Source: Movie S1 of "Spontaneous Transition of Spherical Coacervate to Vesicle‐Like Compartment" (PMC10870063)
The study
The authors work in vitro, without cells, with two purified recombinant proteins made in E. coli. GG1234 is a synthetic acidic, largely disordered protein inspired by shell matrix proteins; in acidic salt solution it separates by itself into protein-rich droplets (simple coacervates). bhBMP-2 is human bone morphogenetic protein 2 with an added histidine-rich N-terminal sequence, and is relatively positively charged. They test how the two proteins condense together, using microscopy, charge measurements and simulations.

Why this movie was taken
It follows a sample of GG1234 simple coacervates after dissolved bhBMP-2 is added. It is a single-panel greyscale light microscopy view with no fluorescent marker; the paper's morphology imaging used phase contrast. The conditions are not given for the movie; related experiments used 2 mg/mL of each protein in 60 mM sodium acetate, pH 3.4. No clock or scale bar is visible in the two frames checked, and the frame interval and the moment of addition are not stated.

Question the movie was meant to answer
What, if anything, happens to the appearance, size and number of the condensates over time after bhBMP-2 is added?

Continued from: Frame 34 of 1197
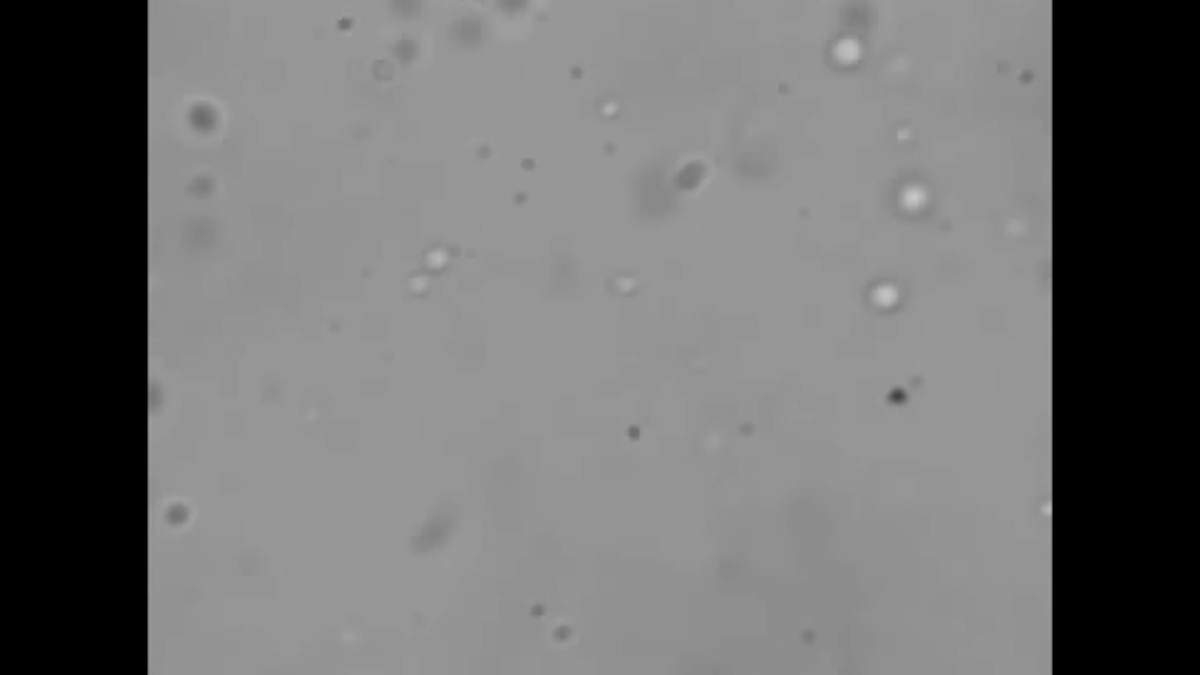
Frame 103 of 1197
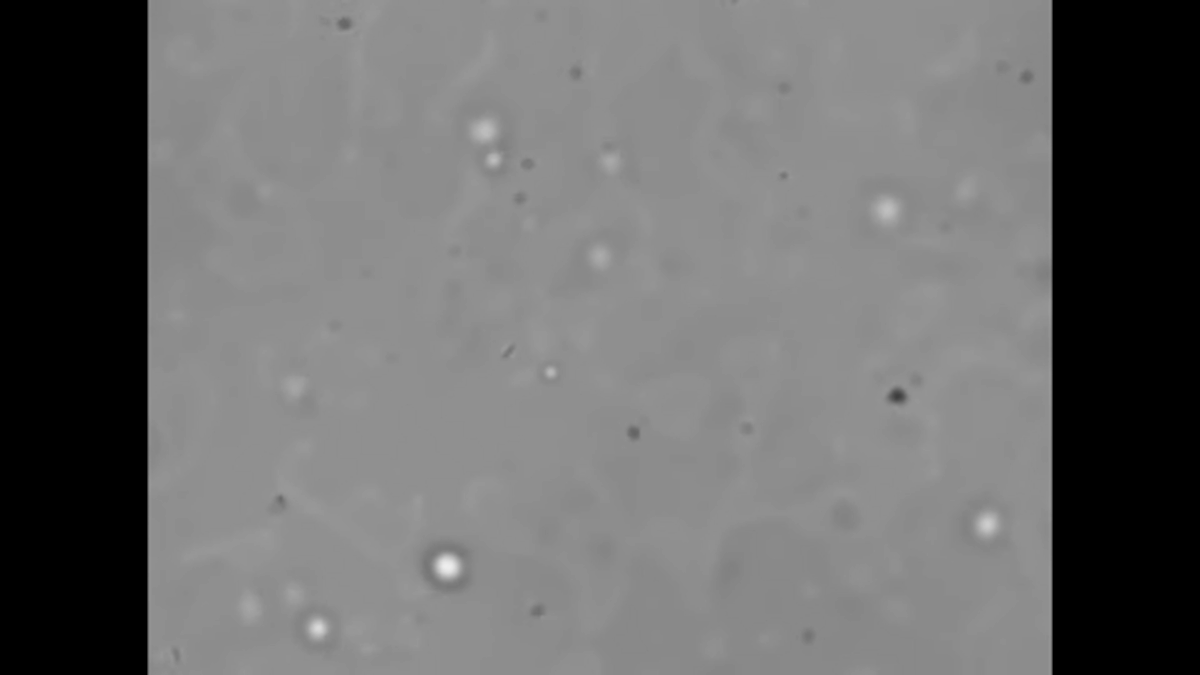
The condensates are now free droplets carried by a slow current. One more set, several of them dark or rimmed, passes at frame 35 and another replaces it by frame 37; from then on about ten bright, round bodies can be followed to frame 103, most drifting in one general direction at different speeds while the small specks stay fixed. Flow is often slower near glass, so depth probably explains much of the difference. The stillness I noted earlier was therefore not their real behaviour.

The brightest droplet is about 1.45 times as long as wide at frame 37 and nearly round by frame 69, with no loss of visible area, as surface tension would make a liquid do after fusion, although blur or compression could mimic this. In the upper field, a larger droplet closes on a smaller one without visibly merging.

Almost all free bodies are now bright; a focus shift or movement to similar depths explains this more simply than bhBMP-2 uptake. New dark specks, one rod-shaped, stay put, perhaps aggregates or debris on the glass. No droplet clearly grows or dissolves.

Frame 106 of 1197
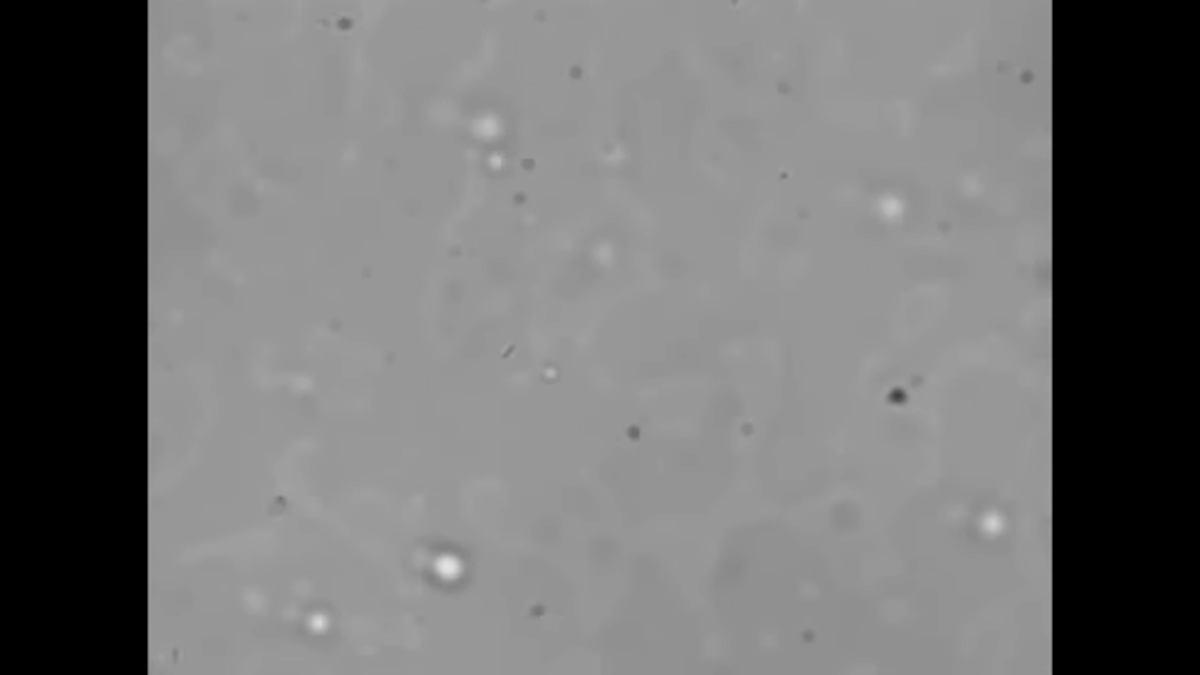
The condensates keep drifting as separate liquid droplets, with no visible response to bhBMP-2. Most free droplets advance slightly in a common direction, while the brightest and the smallest barely move and the fixed specks stay put, so the current still carries individual droplets at unequal speeds, probably because they lie at different depths. In the upper field, the larger droplet and its small neighbour are now slightly farther apart. Their earlier approach was therefore probably one droplet passing another at a different depth, rather than the start of fusion.

At frame 104, a faint patch appears behind several droplets, always on the same side and roughly similarly offset. Budding or adhering satellites would hardly form together in this way, so these patches are more likely image remnants from compression. Two paler droplets weaken abruptly at the same time, as the whole solution brightens, so their fading is not evidence of dissolution.

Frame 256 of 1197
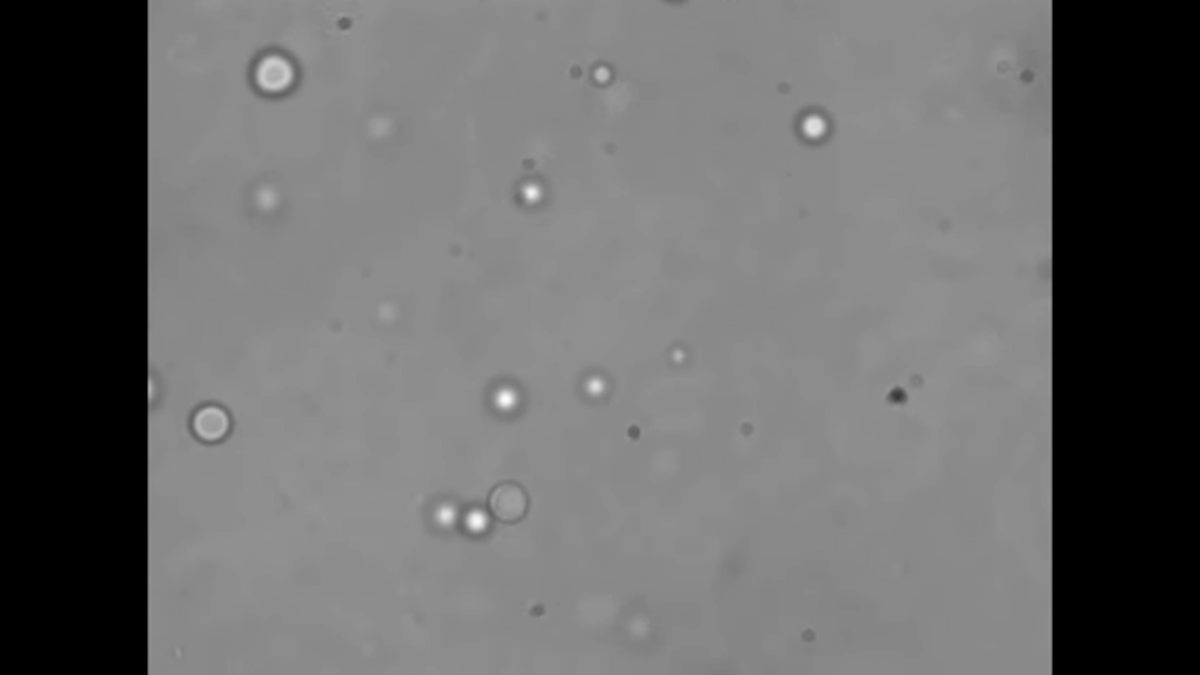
The larger condensates now appear to be sinking through the focal plane toward the lower glass as the current carries them. Just after frame 106 the free droplets step back together against their drift while the fixed specks stay put, so the liquid was briefly disturbed; the drift then resumes. The brightest low-lying droplet changes from a blurred bright spot to a sharply rimmed body and then a thin, nearly clear circle, while its drift slows markedly, as expected near a surface. Droplets entering later on the left follow the same sequence at different times, so refocusing of the whole field is unlikely. Protein-rich droplets are usually denser than the surrounding solution, and larger ones settle faster.

Dissolution or bhBMP-2 uptake could also lower optical contrast, but the first droplet keeps a similar diameter once sharp and the others fade in turn, so passage through focus explains this better. The rimmed outlines show round, apparently uniform bodies without a visible shell or hollow: their interiors stay brighter than the surrounding solution. Two bright droplets approach the settled one without merging, probably because they still lie at different depths. The earlier upper pair separates further, confirming a passing encounter.

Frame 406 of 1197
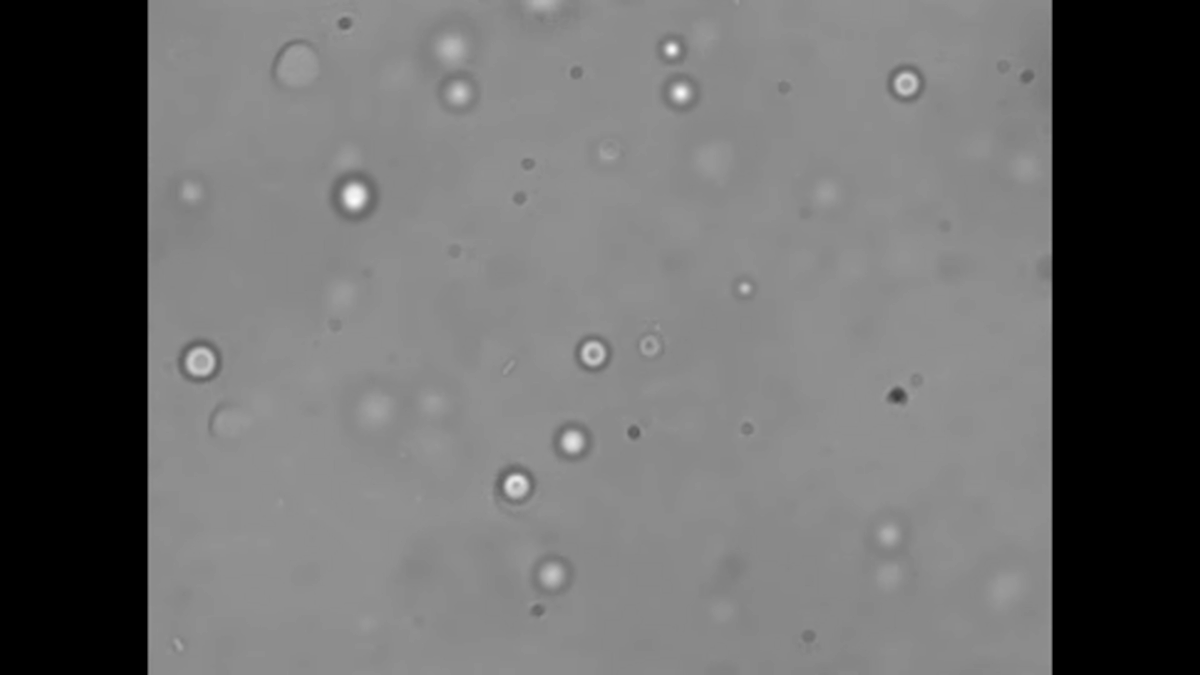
The largest condensates now seem to wet the glass and flatten. The upper-left droplet goes from a bright, rimmed sphere to a thin circle by about frame 343, then becomes slightly wider, less round and nearly invisible. The left-hand droplet follows, losing its outline until mainly one arc remains, and the earlier settled body fades to a faint trace. A spreading liquid would become a thin cap that refracts little light. I therefore correct my last note: passage through focus explains the first contrast loss, but not the later change of shape and broken outline. Dissolution or refractive-index matching after bhBMP-2 uptake remains possible, although no steady shrinkage is visible.

Smaller condensates begin to differ inside. About half of the sharp droplets now show a dimmer center within a bright ring, and the small central one, as it sharpens and fades, has a center darker than the surrounding solution. That could be a first dilute space inside a droplet, but passage through focus also makes temporary rings. One bright droplet comes to rest over the fading settled body and keeps its own outline; its companion drifts on, and neither visibly fuses. New blurred droplets are more probably carried in or sinking than newly nucleated.

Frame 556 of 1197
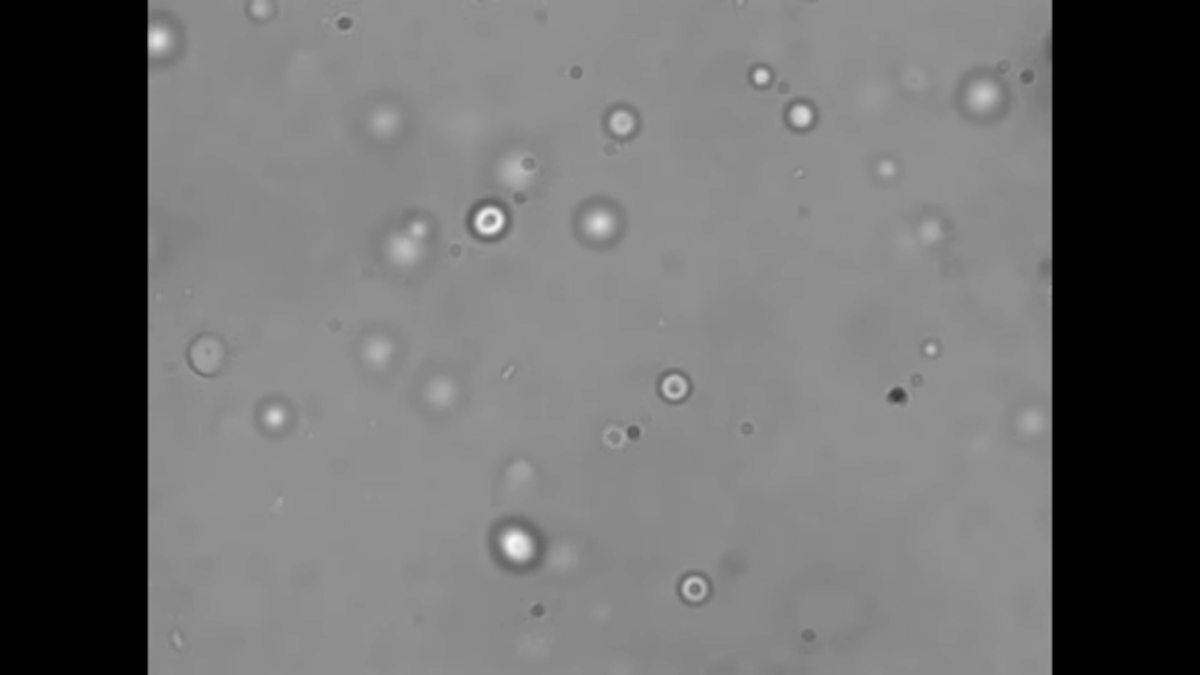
Some condensates now begin to look hollow. In the large upper-left droplet drifting toward the center, the middle is well brighter than the solution at about frame 479 and as dark as the solution or darker by frame 556, inside a persistent bright ring. In all, four of nine sharply imaged droplets have such dark cores, against one of ten at frame 406 and none at 256. This fits dilute liquid collecting inside a protein-rich shell, a vesicle-like condensate. Focus alone explains it poorly, because droplets that settled earlier kept uniform, brighter interiors until they faded, although phase-contrast halos may deepen the effect. In another charged condensate, adding a competing polyelectrolyte (RNA) past a threshold also produced hollow droplets (PMC8894376). bhBMP-2 could act similarly here, but it is not labelled.

Other condensates keep flattening at the glass. The left-hand droplet thins from a bright body to a faint, slightly uneven circle around a tiny dark dot, without clear shrinkage. The droplet resting over the settled body loses its outline on the overlapping side, leaving a pale cap; the two may be coalescing as thin films, though low contrast could hide a boundary. The current keeps replenishing suspended droplets, so the number in view cannot measure nucleation or loss.

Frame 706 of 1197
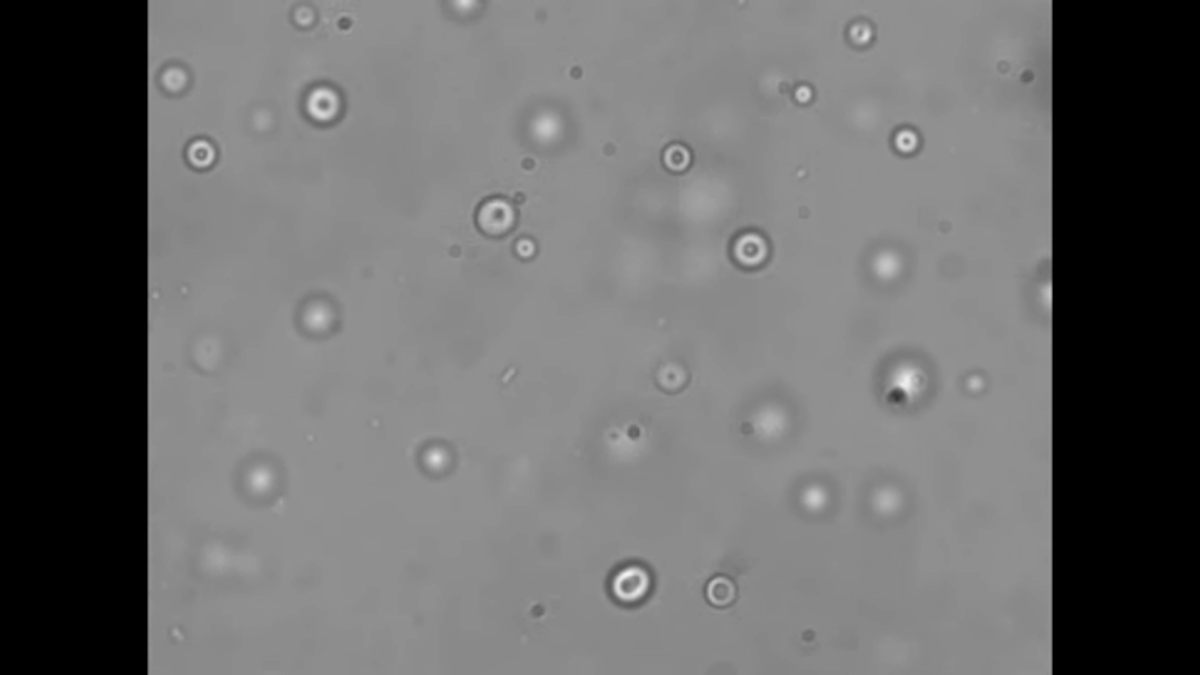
Hollowing spreads to most of the well-focused condensates: nine of fourteen now have a core darker than the surrounding solution inside a bright ring. The largest bright droplet, low in the field, slows and sharpens; a dark pocket appears in it at about frame 593, falls below the brightness of the solution by about frame 620, and lies off-center, with a second dark spot emerging beside it by frame 700. In the large stopped droplet near the central specks the core darkens further while the outer rim pales. New arrivals at upper left also show dark cores as they sharpen, and each core travels with its droplet, so it belongs to the condensate rather than to a particle on the glass. Dilute lumens within protein-rich shells explain this best; off-center pockets are hard to get from a uniform spherical lens.

Some hollow droplets also lose their outer contrast near the glass. The one beside the central speck loses its ring by about frame 631 but keeps a small dark spot, either a remnant core or dense residue. A small droplet slides past the large stopped one and stays separate, either at another depth or resisting fusion. Whether bhBMP-2 drives the hollowing cannot be seen without a label.

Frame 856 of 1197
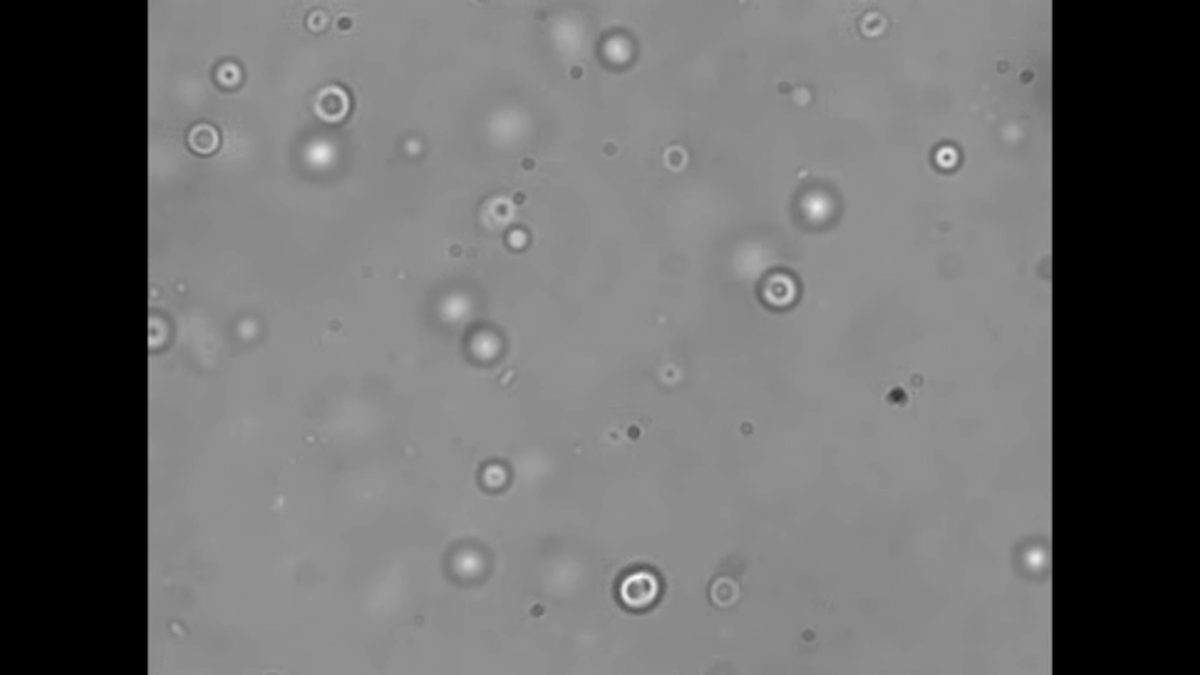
The large lower condensate becomes divided inside. By about frame 727 a bright wall separates two dark pockets, and both pockets and the wall persist to frame 856 while the droplet barely moves. Two dilute compartments within one protein-rich shell fit this better than lensing, which should give a single pattern centered on the droplet. They could come from two lumens formed separately or from hollow droplets that merged earlier; no merger is seen here. Dark cores are now the rule, present in twelve of fifteen well-focused droplets, and in the larger ring at upper left the core widens as the droplet comes to rest.

The shells of condensates stopped at the glass still pale one by one, but the droplets do not narrow. The ring at upper center fades at nearly constant width, and the central droplet and the one near the central specks lose their outer rims while their dark cores stay. Thinning of the shell by wetting or loss of protein could do this.

Another droplet, left of center in the lower field, stops by about frame 806 with a bright interior, so not every condensate has hollowed. A suspended droplet crosses the upper-center ring near frame 756 and emerges intact, probably at another depth.

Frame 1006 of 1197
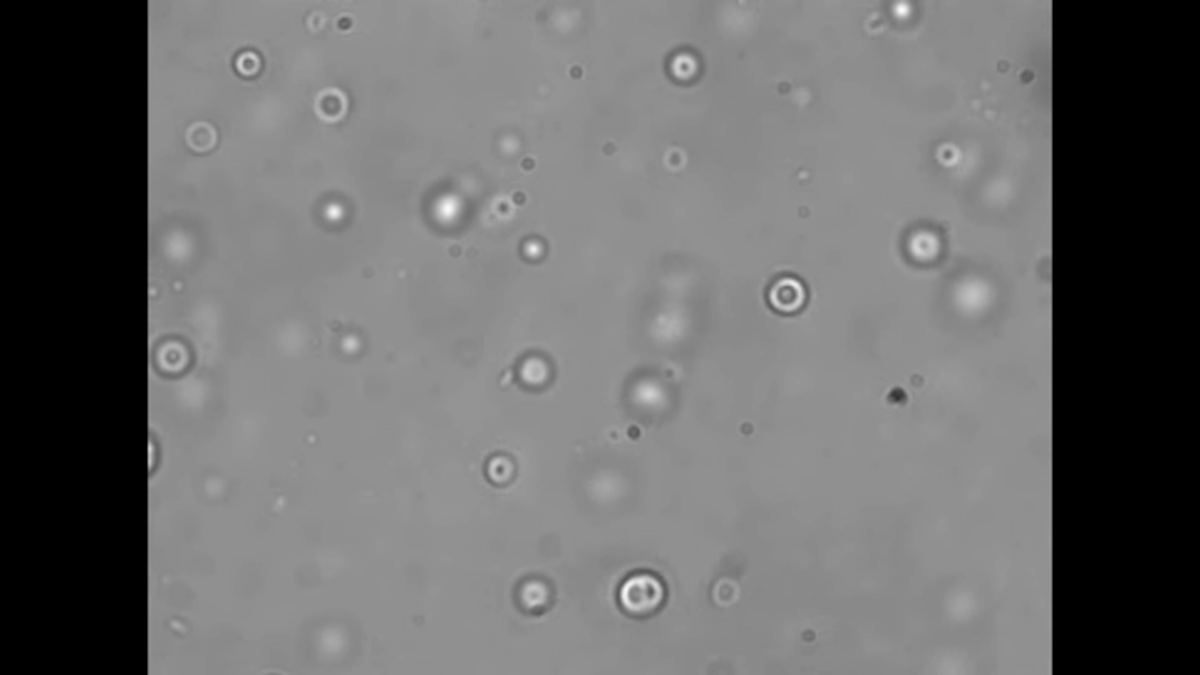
A condensate already at rest now turns hollow almost in place. The droplet that stopped low and left of center by about frame 806 still has a center brighter than the solution at frame 856, but the center is far darker than the solution by about frame 956, inside a bright ring. Since it creeps only a fraction of its width meanwhile, an internal change explains this better than drift, though a last small descent may sharpen the contrast. The ringed droplet right of center widens its dark core by about a third with little outward growth, and the large lower droplet keeps two pockets and its dividing wall. Together these suggest that dilute liquid continues to collect inside protein-rich shells, although bhBMP-2's role remains untested.

Shells near the glass keep paling. The two stationary droplets at upper left thin to paler rings without narrowing, the one at upper right dims between about frames 956 and 990, and the pale body near the central specks loses most of its outline around an unchanged dark core.

The droplet left of center slides over a rod-shaped particle, looks irregular while above it, then appears uniform again, so fluid probably still separated it from the surface. A faster, blurrier droplet crosses it without merging, consistent with a higher, quicker layer.

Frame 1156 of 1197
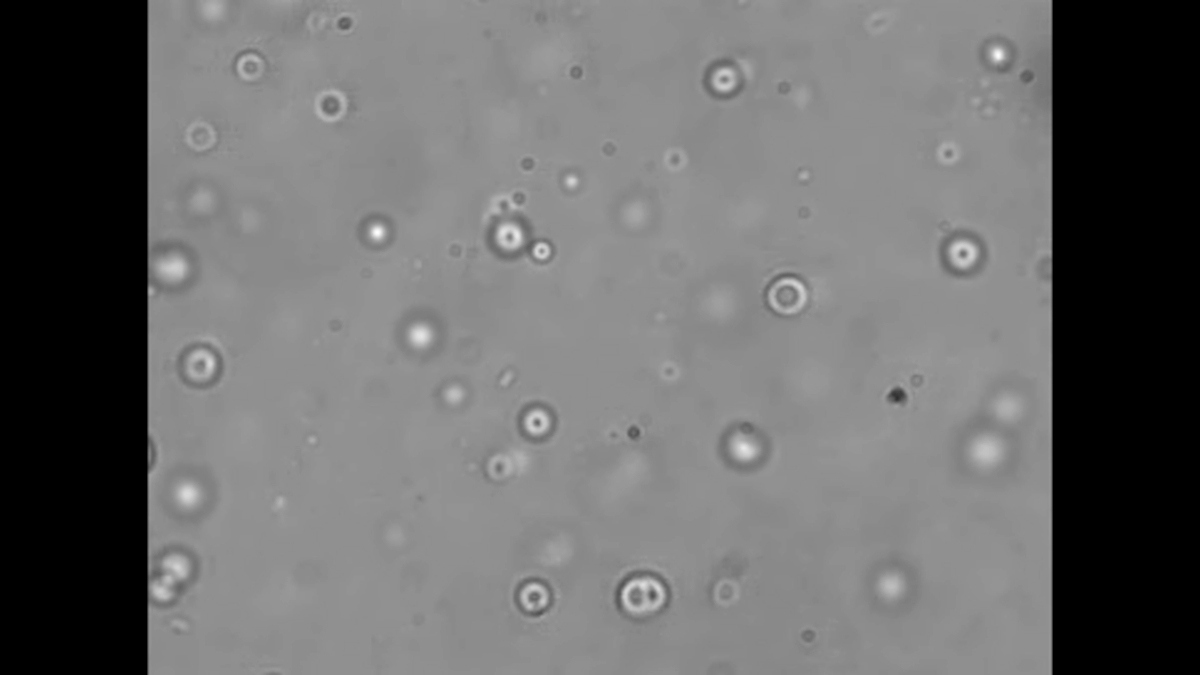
Several more condensates change from uniform disks to rings with dark cores as they slow near the glass. The droplet that left the rod-shaped particle does so after about frame 1081, the small droplet beside the large one near the central specks from about frame 1087, and the large one itself by about frame 1139. Settling into focus could reveal a lumen already present or coincide with its formation; this interval cannot separate the two.

The ringed droplet right of center argues for continued internal change, because it has stopped moving yet both its dark core and its outer outline widen by more than a tenth while its dark rim pales. Uptake of water into an enclosed dilute lumen could swell a droplet in this way, as internal vacuoles swell DNA droplets in another system (PMC10275875), but spreading on the glass or a small focus drift could also widen it. The droplet stopped since about frame 806 pales without narrowing, so its fading is better explained by a thinning shell than by shrinkage. The large lower droplet keeps both compartments without shrinking.

The large droplet and its neighbor end almost touching without fusing, and a close group drifts in at lower left, also unmerged. Different depths or slow film drainage could explain this.

